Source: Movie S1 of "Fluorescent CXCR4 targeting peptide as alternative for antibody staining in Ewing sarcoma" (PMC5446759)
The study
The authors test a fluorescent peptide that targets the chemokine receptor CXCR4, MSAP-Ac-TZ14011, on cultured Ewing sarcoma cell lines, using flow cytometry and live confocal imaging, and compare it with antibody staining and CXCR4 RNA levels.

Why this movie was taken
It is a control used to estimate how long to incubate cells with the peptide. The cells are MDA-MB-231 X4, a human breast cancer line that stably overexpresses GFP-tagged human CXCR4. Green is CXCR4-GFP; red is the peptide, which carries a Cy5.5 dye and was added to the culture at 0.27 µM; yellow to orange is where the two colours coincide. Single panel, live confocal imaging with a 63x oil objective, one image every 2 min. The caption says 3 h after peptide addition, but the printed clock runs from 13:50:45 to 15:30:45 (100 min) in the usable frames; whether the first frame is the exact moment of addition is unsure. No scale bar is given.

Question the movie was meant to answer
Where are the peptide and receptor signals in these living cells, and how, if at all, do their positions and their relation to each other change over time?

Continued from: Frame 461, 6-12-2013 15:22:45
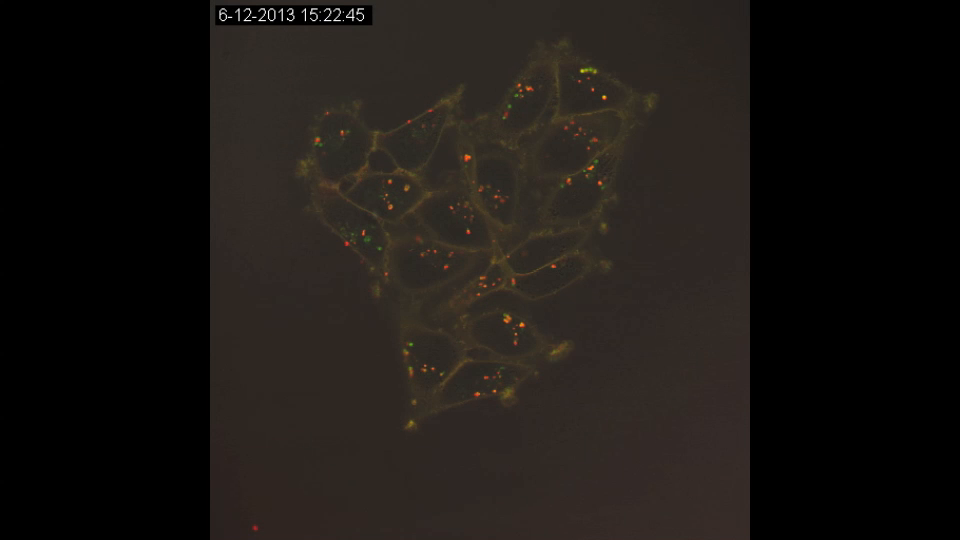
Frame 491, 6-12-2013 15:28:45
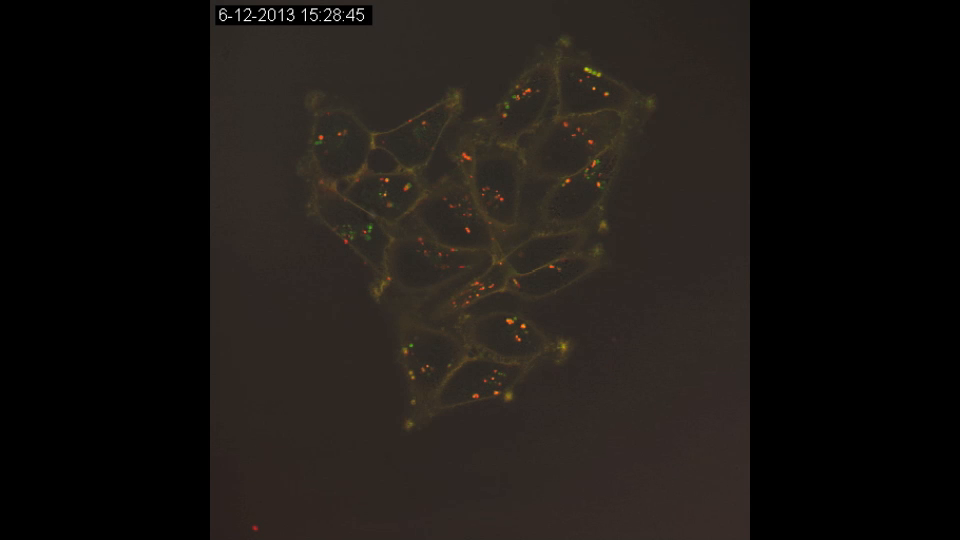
The cells are holding most of the peptide they took up with CXCR4 in vesicles, and six minutes bring mainly reshuffling. In the narrow cell below the central junction, the peptide-rich vesicles persist and now spread farther along its long axis, which supports real loading over a brief focus change; transport along microtubules would explain the alignment.

In the small round cell, a loose line of mixed vesicles drew into a close pair. Beside the oval central cell, the compact body stretched into a two-lobed shape, which favours reversible docking over complete fusion.

The left free-edge cell's GFP vesicles regrouped but still show little peptide, apart from the peptide-rich vesicle beside them. The upper-right chain is unchanged, its GFP and peptide about balanced, unlike those stores.

At the surface, both signals persist. Ruffles keep remodelling: the drawn-out tip near the upper-left corner gathered into a tuft, and the lower-right tuft became more compact, probably through actin-driven folding.

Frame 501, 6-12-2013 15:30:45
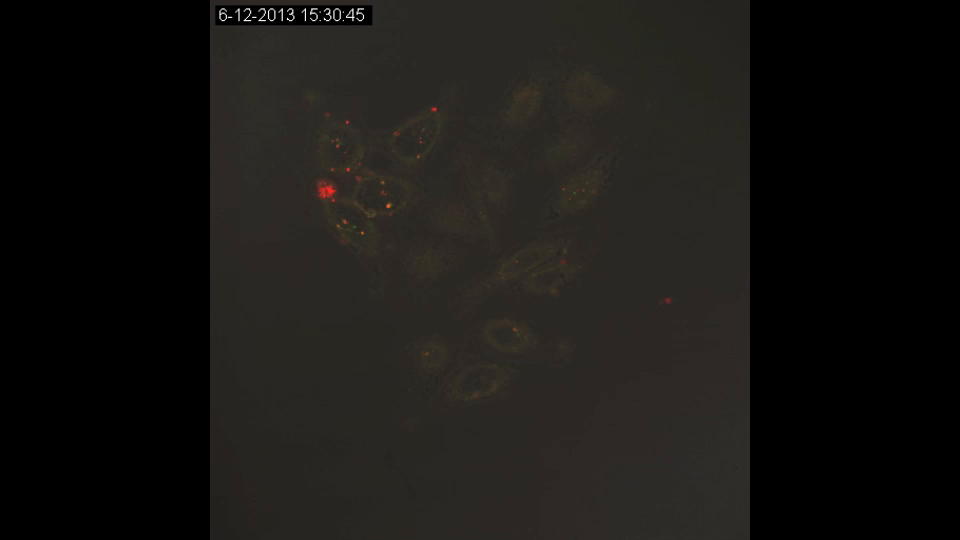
The cells have almost certainly not lost their receptor or peptide. The focal plane has jumped, probably upward, because every cell now shows a smaller, dimmer profile inside its former footprint, and the ruffles and broad cell–cell borders vanish together within two minutes. Synchronous contraction or bleaching would not explain the different set of specks.

At this level the upper-left cells still appear as receptor-bearing rings enclosing vesicles, whereas many others show only a hazy patch, as expected if the section grazes their upper membrane. Those left-hand cells are therefore taller, or the plane is tilted. Their vesicles include peptide-rich and mixed ones, so internalised peptide is distributed through cell height. The left free-edge cell holds several mixed vesicles here, more than in the lower plane, so its mostly GFP stores there did not represent the whole cell.

The large peptide-only clump beside these cells is probably an aggregate or debris lying on them; a faint peptide-rich patch already marked that place. This frame cannot settle whether surface receptor declined.

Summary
CXCR4 traffics between the cell surface and internal vesicles, and in these breast cancer cells it appears to carry the bound peptide inward. At 13:50:45, peptide and CXCR4-GFP already coincide along cell–cell borders and ruffles, while internal receptor stores lack evident peptide; the ruffles gain peptide over the next two minutes. A few mixed vesicles appear by 13:58:45–14:04:45. By 14:14:45 they are clearly more numerous, and by 14:28:45 nearly every cell holds some. Vesicular peptide then levels off at about 14:30–14:40, while vesicular GFP keeps falling, by more than half overall, until about 15:00. Peptide-dominated vesicles are prominent by 15:02:45 and GFP-only stores have dwindled. Several old GFP stores fill with peptide in place. This fits endocytosis followed by delivery toward acidic late endosomes or lysosomes, where GFP may be quenched or degraded, though no organelle marker confirms it. Large bodies form and break up again. Borders keep both signals to 15:28:45, probably because recycling or new receptor replaces what is taken up. Meanwhile the outer cells repeatedly fold and spread their ruffles. The dim 15:30:45 image reflects a focus jump.

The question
The movie answers partly. It clearly shows surface coincidence with unlabelled internal stores (13:50:45, 13:56:45), then a rise of mixed and peptide-dominated vesicles (14:14:45, 14:28:45) to a plateau that lasts to 15:28:45. The two signals therefore begin together at the membrane and later partly diverge inside, while still sharing the borders. Inward movement is inferred, because two-minute gaps prevent following vesicles from the membrane. A half-time of about 22 min for ligand-free CXCR4 internalisation in another cell line (PMC8115334) makes basal endocytosis a sufficient explanation. The movie does not establish binding kinetics: the early gain at the free edges exceeds compression noise and the medium brightens with it, but addition time is uncertain and focus may contribute. Border peptide and GFP both dim by roughly a fifth or less from 14:04:45 to 15:28:45, so large surface loss is unlikely, but a small one cannot be separated from bleaching or focus. Without receptor-negative or competitor-treated cells, CXCR4-dependent uptake is likely but unproven.

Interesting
1. The upper-right cell keeps a GFP-rich chain throughout. Its peptide roughly triples, mostly by about 14:50, until it matches GFP, while its GFP falls only modestly. Its shift toward the free edge is only a little larger than that of the cell's lower border, so most of it is movement of the cell. A lone vesicle in the same cell, followed from 14:00:45, also becomes peptide-dominated with steady GFP. These are long-lived stores that slowly receive peptide; that is well supported, their identity is not. Test: Rab11, Golgi and LAMP1 markers.

2. GFP in vesicles falls by more than half by about 15:00 and then holds, while border GFP and the chain lose far less. Uniform bleaching fits this poorly; receptor degradation, acid quenching, return of receptor to the surface or separation of peptide from receptor could explain it. The shift is well supported, the cause unknown. Test: bafilomycin, an acid-resistant receptor tag, protease inhibitors and peptide-free imaging.

3. Two rings bearing both signals, one in the upper-left corner cell from 14:04:45 and one in the left-central cell from 14:14:45, lay just inside cell edges, shrank, became more peptide-dominated and ended as compact spots before 14:48:45. Macropinocytosis may provide a second uptake route, but confidence is moderate to low with only two events. Test: fluorescent dextran, clathrin or macropinocytosis inhibition, and faster three-dimensional imaging.

